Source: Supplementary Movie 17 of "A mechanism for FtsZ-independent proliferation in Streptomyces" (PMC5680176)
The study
Streptomyces grow as branching filaments (hyphae) that extend from their tips and together form a mycelium. The authors deleted ftsZ, the gene for the central bacterial cell division protein, in Streptomyces venezuelae, and study how the mutant grows and responds to damage.

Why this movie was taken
It is one of a set in which mycelium is exposed to lysozyme, an enzyme that degrades the cell wall. Mechanically made fragments of the ΔftsZ mutant were loaded into a CellASIC ONIX microfluidic chamber and grown in TSB medium with continuous flow. Lysozyme was supplied at increasing concentration, up to 100 µg/ml; the times of the changes are not given. Single panel, phase contrast, 100x objective, no fluorescent marker; intact hyphae look dark. One image every 5 min, 67 frames, so about 5.5 h if none are missing. No clock or scale bar is visible in the frames seen. The regularly spaced dark squares with bright edges are not identified in the paper.

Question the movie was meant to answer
How do the mutant hyphae change over time under lysozyme, and how does any change compare between different parts of the mycelium?

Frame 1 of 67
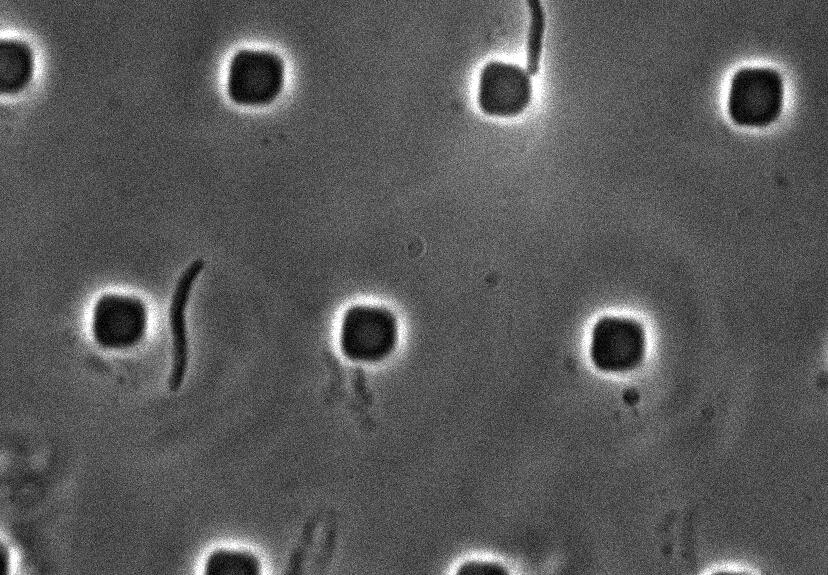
The system is a pair of short hyphal fragments of *Streptomyces venezuelae* lacking FtsZ. A hypha is a peptidoglycan tube under turgor. In wild-type *Streptomyces*, the polar protein DivIVA directs new wall synthesis to the tip and to new branch sites along the side, while the older lateral wall extends little. FtsZ normally builds the occasional cross-walls that divide the filament into compartments. Without it, the mutant should keep growing at its tips, but a breach could drain a long stretch of shared cytoplasm unless something else seals it off.

Lysozyme will probe this by cutting the glycan strands of the wall. Tips and older regions may differ in how well they withstand it, because their walls differ in age and in the amount of ongoing synthesis.

For now both fragments look intact. One lies free with both ends visible, slender, gently curved and unbranched; the other ends against a chamber structure, probably a support pillar, and continues out of view. Their evenly dark contrast means dense cytoplasm is retained along their length, so any ends broken during fragmentation have probably sealed. Neither shows bulging or pale, emptied stretches. A single frame cannot show whether they are growing, or which ends are active tips.

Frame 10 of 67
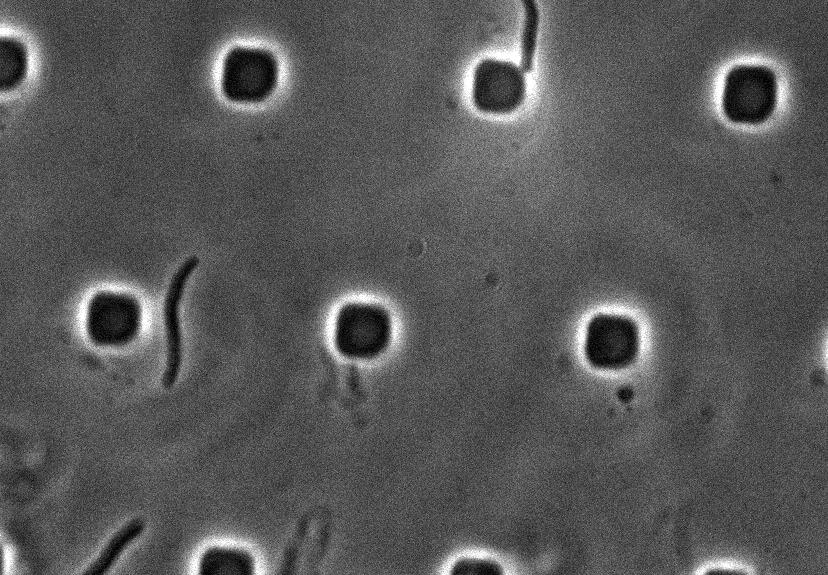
A third hypha is extending by tip growth. Its leading end enters from outside the view midway through the interval and advances in each later view, by about five hyphal widths in roughly 25 min. That steady forward progress, with the trailing part staying on the same track, fits insertion of new wall at the apex, probably organised by DivIVA. It also shows that this mutant can extend a tip without FtsZ, as expected if polar growth does not depend on the division machinery.

The two original fragments show no measurable elongation over about 45 min; their small shift matches that of the pillars. They remain dark and unbranched, so they have kept their cytoplasm but are not visibly growing. Possibly shearing removed their active tips and they must first assemble new growth sites, though a non-viable fragment could look the same.

No hypha bulges or pales, so there is no visible lysozyme damage yet; whether the enzyme has arrived cannot be told.

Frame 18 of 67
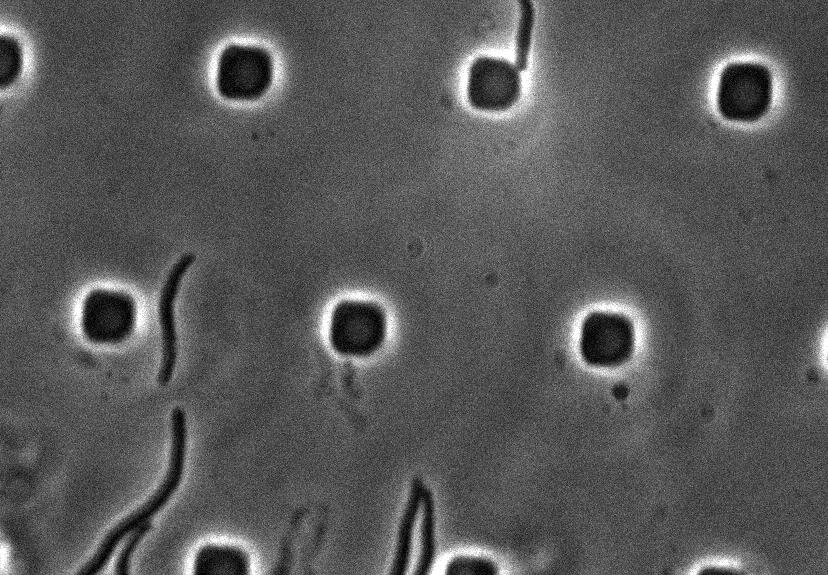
The mycelium reaching into this area is still growing by tip extension. The third hypha has added about ten hyphal widths in 40 min, at a steady or slightly rising rate, with the trailing part keeping its track while the apex curves away. This again fits wall insertion confined to the tip. Sustained elongation implies that turgor and wall assembly are still in balance there.

More hyphae now enter from outside the view. One meets the flank of the growing hypha; it was first visible away from the contact point, so it probably arrived there rather than branching from it. Farther along, two hyphal arms converge to a point and advance at a similar pace. They are probably two tips growing together, though a sharply bent single hypha pushed forward could look alike.

The two original fragments still show no elongation after about 85 min, making recovery from shearing less likely. Every hypha stays dark and of even width, so there is still no visible lysozyme damage at tips or along older walls.

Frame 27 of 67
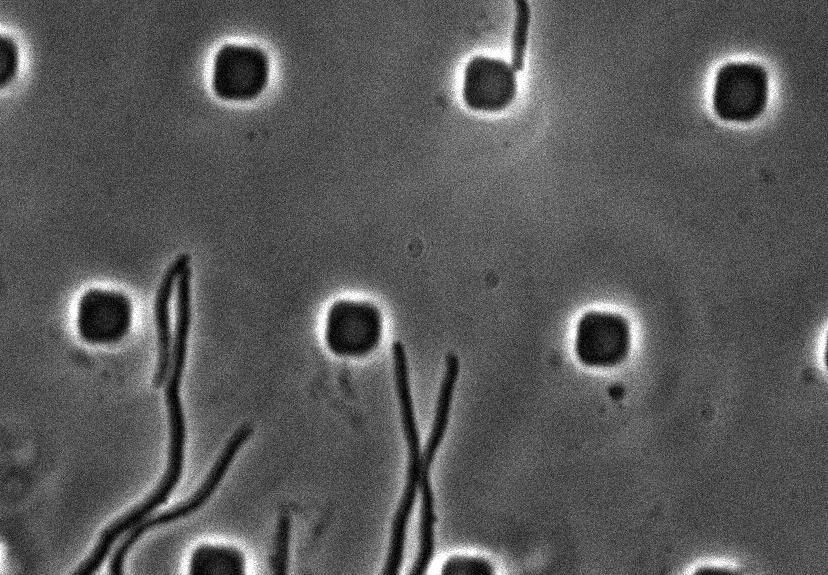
Four hyphae now extend by tip growth at similar rates, each adding roughly 11 to 13 hyphal widths in 45 min, so polar wall synthesis continues across this part of the mycelium. The two converging arms have crossed and spread apart as separate blunt tips, which settles the earlier doubt: they are two hyphae, not one bent filament. The hypha that met its neighbour's flank has turned away and kept growing, so contact redirected its apex without stopping it. Another hypha has just entered beside them.

The first growing hypha ran alongside the free fragment and has reached its far end. The fragment still does not elongate, and its near end has looked thinner and paler since the hypha arrived. The passing hypha may have pushed that end out of focus; local loss of cytoplasm is also possible.

The growing tips and the older walls behind them remain dark and even in width, so neither shows lysozyme damage. The enzyme is either absent or still tolerated.

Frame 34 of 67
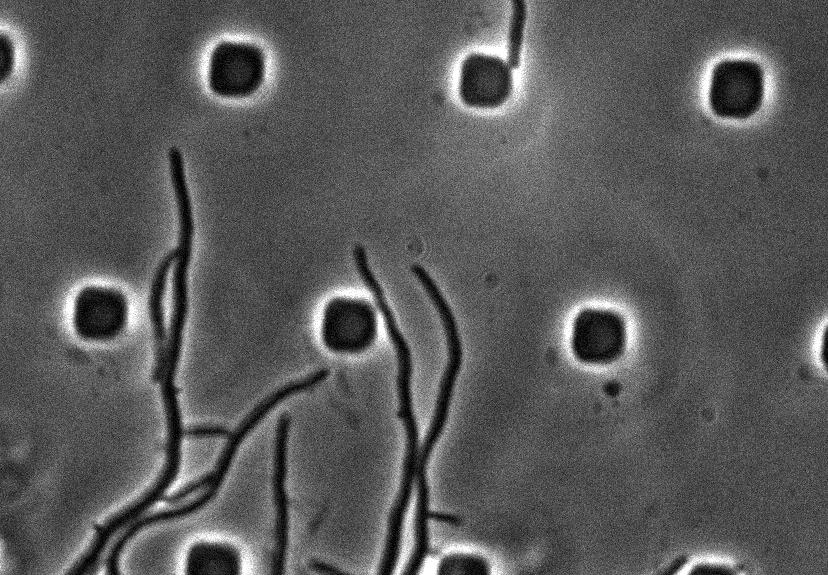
The mycelium has begun lateral branching, so older wall behind the tips is now founding new growth poles. At least three side branches emerge from the flanks of the growing hyphae during these 35 min. Two come from the first growing hypha and reach its neighbour, while another leaves one of the crossed hyphae: it is a clear bump roughly 15 hyphal widths behind the tip at the start of this interval, and the tip has since drawn ahead to more than 20. Small new bumps elsewhere probably mark further sites. In wild-type *Streptomyces*, DivIVA foci, which can break off from the tip focus, mark such sites [PMC3297577]; here this is inferred, but FtsZ is evidently not needed.

The leading tips keep extending, by about 10 widths for the first hypha, at much the same rate as before. The best-followed branch lengthens somewhat more slowly, perhaps because its apex is still maturing. A tip beside a pillar slides past without stalling.

The two original fragments still do not elongate or branch. Tips and older walls of the growing hyphae stay dark and even, so lysozyme damage is not yet visible.

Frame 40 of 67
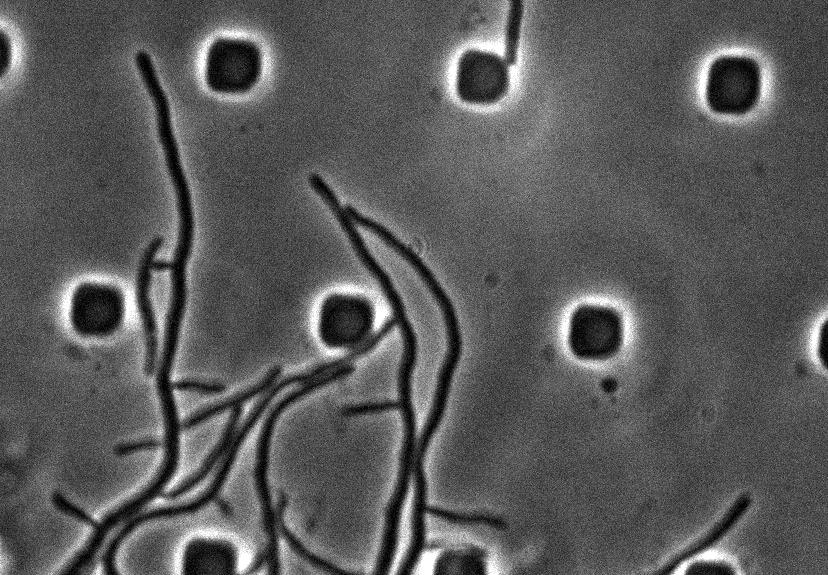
The mycelium is turning its new branch sites into working growth poles, so much of the added length now comes from older flanks as well as leading tips. Small bumps on the first hypha and on one crossed hypha have become side branches about four to five hyphal widths long, confirming the earlier guess that they marked branch sites. These branches grow more slowly than the main apices, which advance about seven to nine widths in 30 min, consistent with young poles still gathering wall-building machinery.

Neighbours deflect growing tips without stopping them: one hypha bends to run beside another, and one squeezes past a pillar to reach a neighbour's flank. A fresh branch from the first hypha appears to push the free fragment aside. That fragment has kept its length, but its near third stays clearly paler than its far half even after it is moved clear of its neighbour. Overlap alone therefore does not explain the paling: the near end may have lost some cytoplasm, or may lie tilted out of focus.

Several leading apices look slightly broader in the latest view. This may be focus, and nothing has clearly bulged or emptied, so lysozyme damage is still not established.

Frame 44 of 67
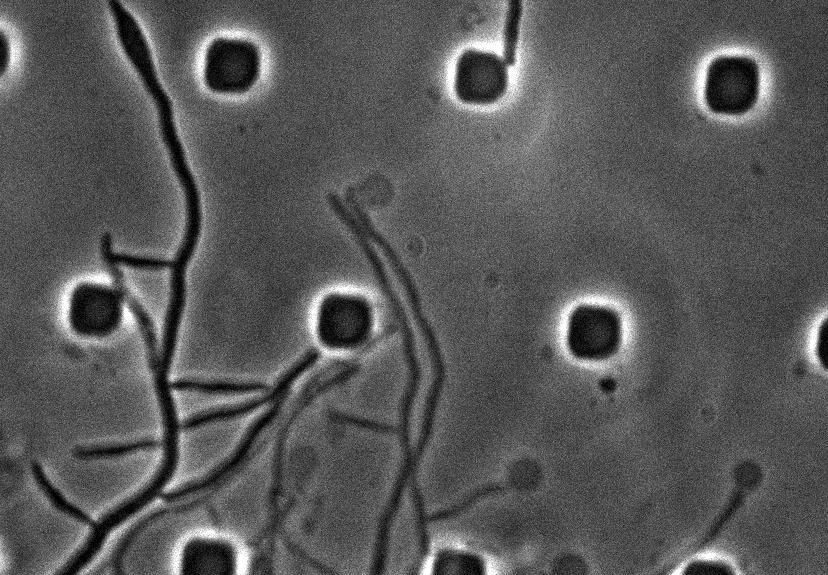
Lysozyme damage now appears abruptly, and it splits the mycelium. Between two consecutive images, at about 200 to 205 min, both crossed hyphae, their side branches and neighbouring filaments pale, and the crossed tips pull back by about four widths. Fading and shortening together indicate sudden turgor and cytoplasm loss, letting the stretched wall recoil. The loss is not quite uniform: the oldest visible stretch of one crossed hypha starts darker and fades over the next 10 min. These filaments may share one cytoplasm, since the mutant should lack cross-walls. Equally, a step in lysozyme could make separate, similarly weakened filaments fail together, and in *S. coelicolor* membrane partitions persist without FtsZ [PMC4909990], so sharing cannot be assumed.

Grey spheres then emerge at apices, first on a side branch, then beside the crossed tips and on a separate hypha that thinned and shortened before paling. They enlarge as they emerge. Young apical wall is probably the weakest exit for membrane and cytoplasm. Whether the spheres are viable is unknown.

The first hypha and its branches stay dark and keep elongating, so they are probably separate or sealed off from the failed filaments. Its leading end has swollen to a spindle about twice the normal width behind a narrower apex, which is now leaving the view: new wall yielded, then tip growth resumed a narrower form. The fragment at the upper pillar stays dark.

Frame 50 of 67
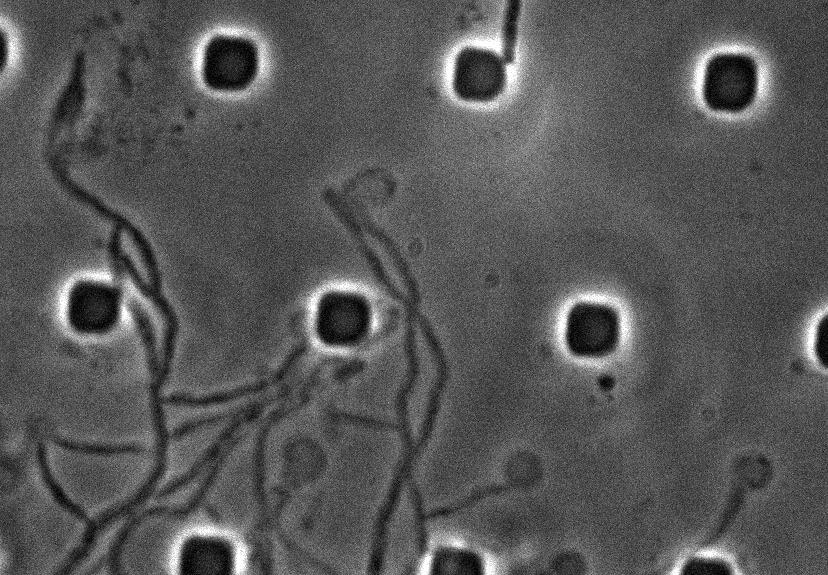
The first hypha now lyses too, so its earlier survival was a delay rather than resistance. The spindle first widens to roughly two and a half normal widths. Then, between two consecutive images at about 220 to 225 min, the hypha and its side branches pale and thin along their visible length, and the leading end springs back by several widths. This is about 20 min after the crossed hyphae failed, which supports a separate compartment or simply a wall that yielded later. Granular material appears beside the swollen spindle near the tip, making that widened young wall the probable rupture site. Most of the lost cytoplasm apparently spilled out there, although a faint grey sphere also forms at the tip of one of its side branches within the next 5 min.

The hypha buckles further over the next 5 min, then stays nearly still: the wall persists as a slack tube that goes on fading slowly, and growth has stopped in all the emptied filaments.

The earlier spheres fill within one or two images of emerging and then stop enlarging, as expected of extruded contents rather than growth. Those at the crossed tips and on the separate hypha fade to outlines, suggesting lost contents; two others stay evenly grey. The fragment at the upper pillar, never seen elongating, remains dark, possibly because wall without active growth is less easily breached, though it may simply be inert.

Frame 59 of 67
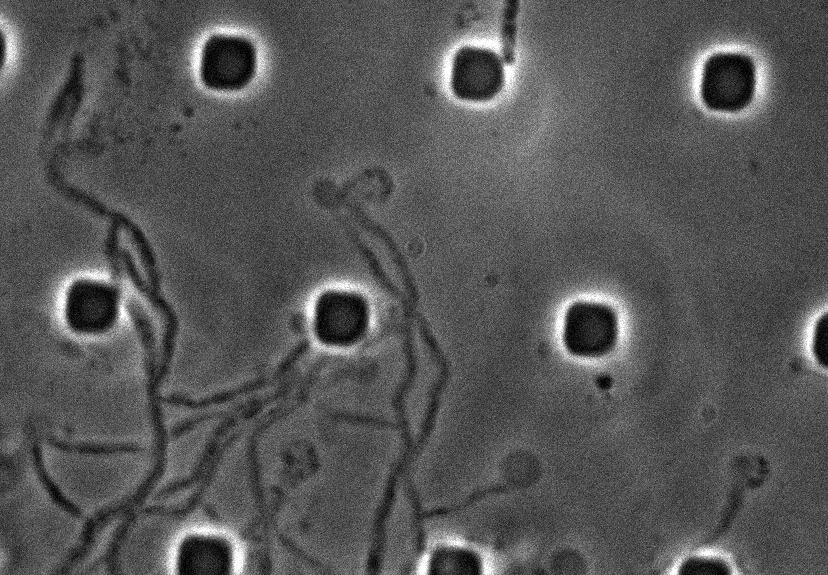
Lysis has given way to slow breakdown of what remains. The grey sphere below the bundled filaments loses its smooth outline and collapses into granular clumps over about 20 min, so it was probably a dying, membrane-bound body with no wall to support it. The sphere on the side branch of the crossed hyphae stays evenly grey but does not grow. No sphere visibly proliferates.

The lysed filaments had not all emptied evenly. A short dark rod at the end of one bundled filament, which outlasted the lysis around it by about 45 min, turns into diffuse grey blobs at the start of this interval. One side branch of the first hypha stays darker than the stem while a pale gap opens at its base, so some contents were locally retained, perhaps behind a membrane or a plug.

Some emptied filaments still extrude material. A small sphere gradually forms at the other crossed tip, and another appears beside the central pillar, near the end of a side branch. Residual membrane and cytoplasm are probably escaping where digestion weakens the apical wall, so tips remain the favoured exits. The spindle and its neck fade further, while most older tubes keep their shape.

From about 250 min the non-growing fragment at the upper pillar turns patchy, with dark stretches separated by paler gaps at unchanged width. Its apparent resistance was therefore probably also a delay, with cytoplasm shrinking or leaking inside a wall that still holds.

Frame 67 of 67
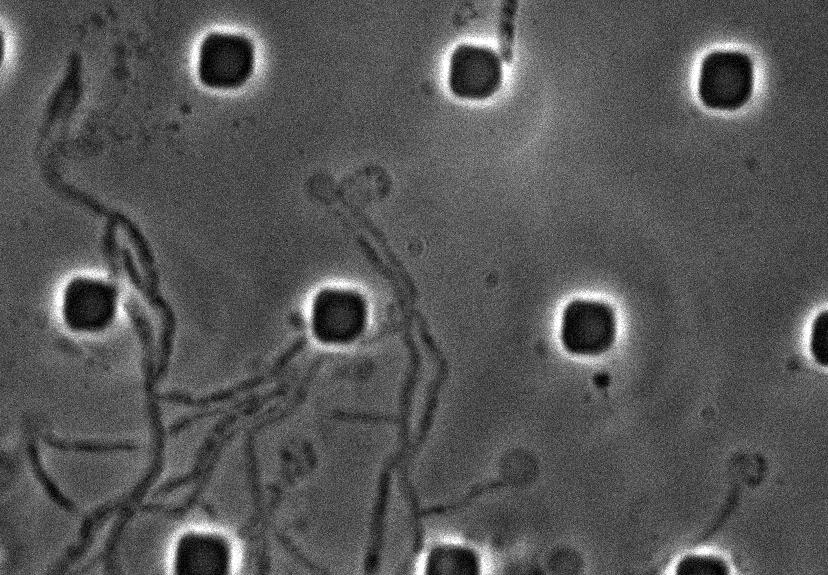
The lysed mycelium is now almost inert. Over these last 40 min no tip advances, no branch forms, and no emptied filament regains dark contrast, so turgor and wall synthesis have not recovered. What continues is slow decay. The two crossed hyphae become fainter just behind their apical spheres while their older stretches keep clear tube outlines, probably because residual contents clear or wall is digested first near the young ends. Below their crossing, the older part of one of them stays darker, with an abrupt end, and a side branch of the first hypha also keeps a darker lumen; contents have lingered locally, but without growth. A slight focus change could add to the fading.

The spheres neither grow nor divide, so nothing here suggests wall-free proliferation. The sphere on the side branch persists, and the collapsed one remains a granular clump. The fragment at the upper pillar stays patchy inside an unchanged width, with its pale gaps still deepening, consistent with a dying cytoplasm in a wall that still holds.

Overall, growing filaments failed abruptly along long stretches, swelling or extruding material mainly at apices, while older lateral wall survived as a mostly empty casing. Separate filament groups failed at different times, which could reflect separate cytoplasmic compartments or walls that yielded at different moments.

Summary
FtsZ-less *Streptomyces* hyphae are turgid peptidoglycan tubes that lengthen by adding wall at their tips, probably organised by DivIVA. Lysozyme weakens that wall until turgor can no longer be held. For about 200 min growth won. Hyphae entering the view extended at a steady rate, and lateral branches arose from older wall from about 130 min and became growing poles by 195 min, so neither tip growth nor branching needed FtsZ. The two original fragments did not visibly elongate.

At 200 to 205 min the crossed hyphae and their neighbours abruptly paled and recoiled, and within 10 min grey spheres emerged mainly at apices. The first hypha kept growing while its end swelled to over twice its width, then lysed at 220 to 225 min, leaving granular material around that end. The emptied tubes never recovered. Until 330 min contents cleared, one sphere collapsed and a late sphere formed at a crossed tip. The fragment at the upper pillar turned patchy from about 250 min.

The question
Growing hyphae lysed abruptly and did not recover. Apices swelled or extruded spheres, while older walls mostly persisted as pale tubes (frames 41 to 46, 50, 67). Paling ran along whole filaments, so the intact-looking older wall does not mean that older cytoplasm survived. It was not uniform, however: an older stretch of one crossed hypha faded more slowly, and that stretch, one side branch and a short rod kept darker contents for a time. Filament groups failed about 20 min apart, and the upper non-growing fragment changed last.

Two companion movies help. In wild type given up to 1000 µg/ml (Supplementary Movie 14), one swollen apical segment emptied at a sharp border while the hypha behind it stayed dark, as cross-walls would allow. In another ΔftsZ example at that dose (Supplementary Movie 16), apical regions swelled in the same way and nearly all visible growing mycelium then paled between two images. Spread of lysis along filaments here fits the missing cross-walls.

The movie answers partly. The sequence and the tip-to-flank contrast are clear. The arrival and local dose of lysozyme are unknown, the first breach may lie out of view, there is no untreated control or wild type at matched dose, and phase contrast cannot show viability. The spheres enlarged only for 5 to 10 min as they emerged, and none divided.

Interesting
1. Filament groups lysed as units at different times, and some stretches emptied less. Each group could share one cytoplasm bounded by FtsZ-independent membranes, which divide hyphae of an *S. coelicolor* ftsZ mutant [PMC4909990], or the groups could be physically separate or simply fail at a common lysozyme step. Synchronous loss is clear at 5-min resolution; barriers are a guess. Membrane dye, cytoplasmic GFP and laser puncture of single hyphae would test this.

2. The first hypha swelled into a spindle, then advanced with a narrower apex before lysing. The tip may have re-established polarity after its new wall yielded. The shape change is fairly certain and recurs in Supplementary Movie 16; the mechanism is not known. DivIVA-mCherry with a fluorescent D-amino acid, imaged at seconds to a minute through a timed lysozyme step, would show whether the growth zone split or reassembled.

3. The non-elongating upper fragment kept its contents longer than the growing hyphae, and then turned patchy without swelling or bursting. That order is not general: in Supplementary Movie 16 non-growing fragments became patchy while growing hyphae were still dark. Growth may therefore decide how a hypha fails, by swelling and bursting or by slow patchy loss, more than how soon; confidence is low. Comparing growing with starved hyphae at equal dose, using a viability dye, would test this.

